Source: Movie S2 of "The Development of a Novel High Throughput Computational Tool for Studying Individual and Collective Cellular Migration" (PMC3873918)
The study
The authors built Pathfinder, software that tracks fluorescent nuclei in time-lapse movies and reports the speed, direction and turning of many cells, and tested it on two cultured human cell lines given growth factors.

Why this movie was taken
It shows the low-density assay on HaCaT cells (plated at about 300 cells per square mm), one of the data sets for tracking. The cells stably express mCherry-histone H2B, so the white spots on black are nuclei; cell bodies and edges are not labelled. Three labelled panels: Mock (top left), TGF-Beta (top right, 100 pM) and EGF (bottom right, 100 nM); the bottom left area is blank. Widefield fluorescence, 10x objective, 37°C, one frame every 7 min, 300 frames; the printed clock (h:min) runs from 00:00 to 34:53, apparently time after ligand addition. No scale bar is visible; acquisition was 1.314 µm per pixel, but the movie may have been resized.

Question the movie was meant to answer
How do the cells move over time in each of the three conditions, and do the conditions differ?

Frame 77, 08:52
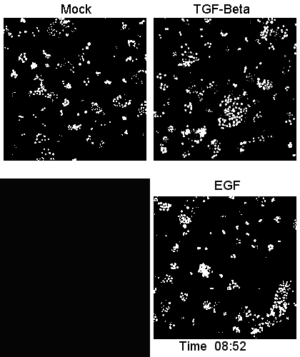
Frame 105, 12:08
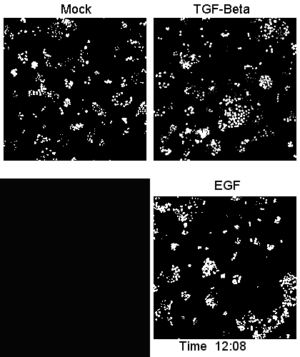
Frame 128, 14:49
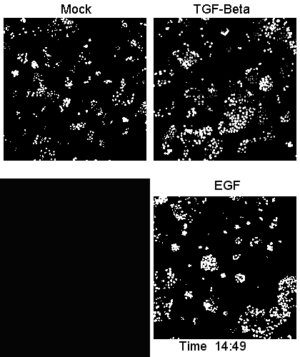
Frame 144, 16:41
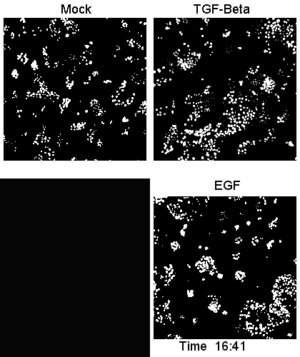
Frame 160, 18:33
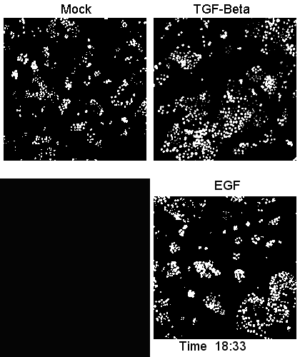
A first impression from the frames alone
Under EGF, travel seems to depend on group size: large collectives cross the field while singles, pairs and small groups in the same medium hardly move. Frames: the right-hand colony, teardrop, left-hand column and central island reshape and travel over many cell spacings. Several singles, a pair and small groups in the upper half stay near their starting sites for about 25 h or more. Small upper-right groups move noticeably only after they chain together (frames 206-248). Established: EGF receptor signalling is usually expected to stimulate crawling or scattering of single keratinocytes, and ERK activity can spread between contacting cells. Inference: in this field EGF may set a permissive state, with travel needing contact, size or tension gradients. Rising speed would then partly follow merging rather than time since ligand. Starting position and clone differences are not controlled.

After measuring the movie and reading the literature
Under EGF, cells in bigger groups move faster
In the single available field of human skin cells given the growth factor EGF, cells in larger groups moved about two to three times faster than cells in small groups during roughly the first nine hours, a wider gap than in untreated cells, but what causes it was not tested.

No replicate field, contact block or signalling readout exists, so cause could not be tested, and the one within-movie test of cause went against it: 67 EGF nuclei followed through a merger did not speed up.

What is seen is a gradient. With each group counted once, speed under EGF rose with group size in 4 of 6 sampled frames, all before about 8 h (rho 0.49-0.69, 26-34 groups each); at frames 101 and 141 it was not significant. Only three to five large groups were available per frame. Nuclei tracked over the first nine hours ran from 6.7 µm/h when alone to about 32 in groups of 16 or more, against 4.3 to 8.5 in untreated cells. Image correlation without tracking gave 7-8 in small and 17-24 in large EGF groups, and 3-5 in all untreated groups. The early gradient survives control for position and surrounding density. MDA-MB-231 cells lack it.

Several measurements narrow this. Untreated groups also show a size trend, at frame 101 a stronger one than EGF; EGF differs in amplitude. After frame 120 the group-level relation vanishes or reverses, and in the upper half it is weak after the first five hours. Late small fragments beside colonies move at 23-27 µm/h. The central island ended only 65 µm from its start, no further than one small object. Six of seven hand-picked small objects followed for 25 h or more ended within 28 µm; one moved 64. Small EGF groups are still somewhat faster than untreated ones in most windows. The upper-right groups sped up before the stated chaining. Only 29% of the field's rise in speed reflects cells shifting to larger groups.

The best reading is that EGF gives most cells modest motility and early, larger cohesive groups move faster. That contact or size causes this is inference; motile cells may instead build or join large groups, or EGF may amplify an ordinary size trend.

The paper's text and Figs 5 and 6 give averages without group size; its other figures were checked only by caption. Fig 5F calls EGF a poor stimulator of speed, whereas EGF outpaces TGF-beta in all seven windows here, unresolved.

The nearest work, PMC6131553, shows EGF-driven, density-dependent HaCaT migration, and independent movement at low calcium. What remains is an early size gradient in one field: a new case of a known kind.

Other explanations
1. Cell-to-cell differences: motile cells build or join large groups and low-motility cells stay alone. For: no speed step on merging; colonies of one HaCaT subtype travel and those of another do not (PMC6131553). Against: the gradient is present at frames 1-40, though sorting before filming is not excluded. About 35%.
2. Generic size trend amplified by EGF, with no EGF-specific gate. For: mock rho 0.22-0.64 and TGF-beta 0.23-0.58. Against: tracker-free mock is nearly flat. This may coexist with the others; about 40% that it is enough.
3. Local density or free space. Partial correlation stays 0.4-0.6 early, but density inside a group cannot be separated from size. About 20%.
4. Tracking error in dense islands. Against: longer lag keeps the speed, tracker-free agreement, slow mock islands. Below 5%; loss of about half the nuclei in large groups remains a possible bias.
5. Small groups spin in place. Resolvable groups turn about 7-26 degrees per hour; round blobs of 1-2 px are unresolved. About 10%.
6. Stage drift: excluded by near-still objects in the same panel.

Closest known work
Nearest: PMC6131553 (passages opened). Same: HaCaT, EGF-driven collective migration, persistence rising with cell density, colonies of 5-60 cells that travel or not by subtype. Differs: starvation and low calcium; sub-confluent EGF-treated cells moved 'seemingly independently' with similar speed build-up, which speaks against a general need for contact. Left as new: an early speed gradient across group sizes within one low-density EGF field.
PMC12866692 (passages around search words): EGF-induced flocking of quiescent HaCaT monolayers at about 16 h; no group-size comparison in what I read.
PMC9943890 (passages opened): T84 colony rotation falls with colony area; none in very small simulated colonies; rotation, not travel.
PMC10392064 and PMC6904747 (passages opened): EGF and keratinocyte motion by optical flow; no size dependence in passages read.
PMC6764804 and PMC4831833 (abstracts only): immobilised EGF and leader cells; edge speed depends on starting geometry.

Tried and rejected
Merger as trigger: no step in EGF (67 nuclei, 51% up) or mock (44, 50% up); TGF-beta 15.0 to 18.3 (111, 63% up). Composition shift as main cause of rising speed: 29%. Chaining at 206-248 as the start of upper-right movement: rise precedes it. A size threshold: the gradient is continuous. A size rule for the whole movie: gone at group level after frame 120. Large collectives crossing the field: not so for the central island. One-frame speeds: jitter gives mock 21-27 µm/h. Rotation of two-nucleus blobs: unresolved.

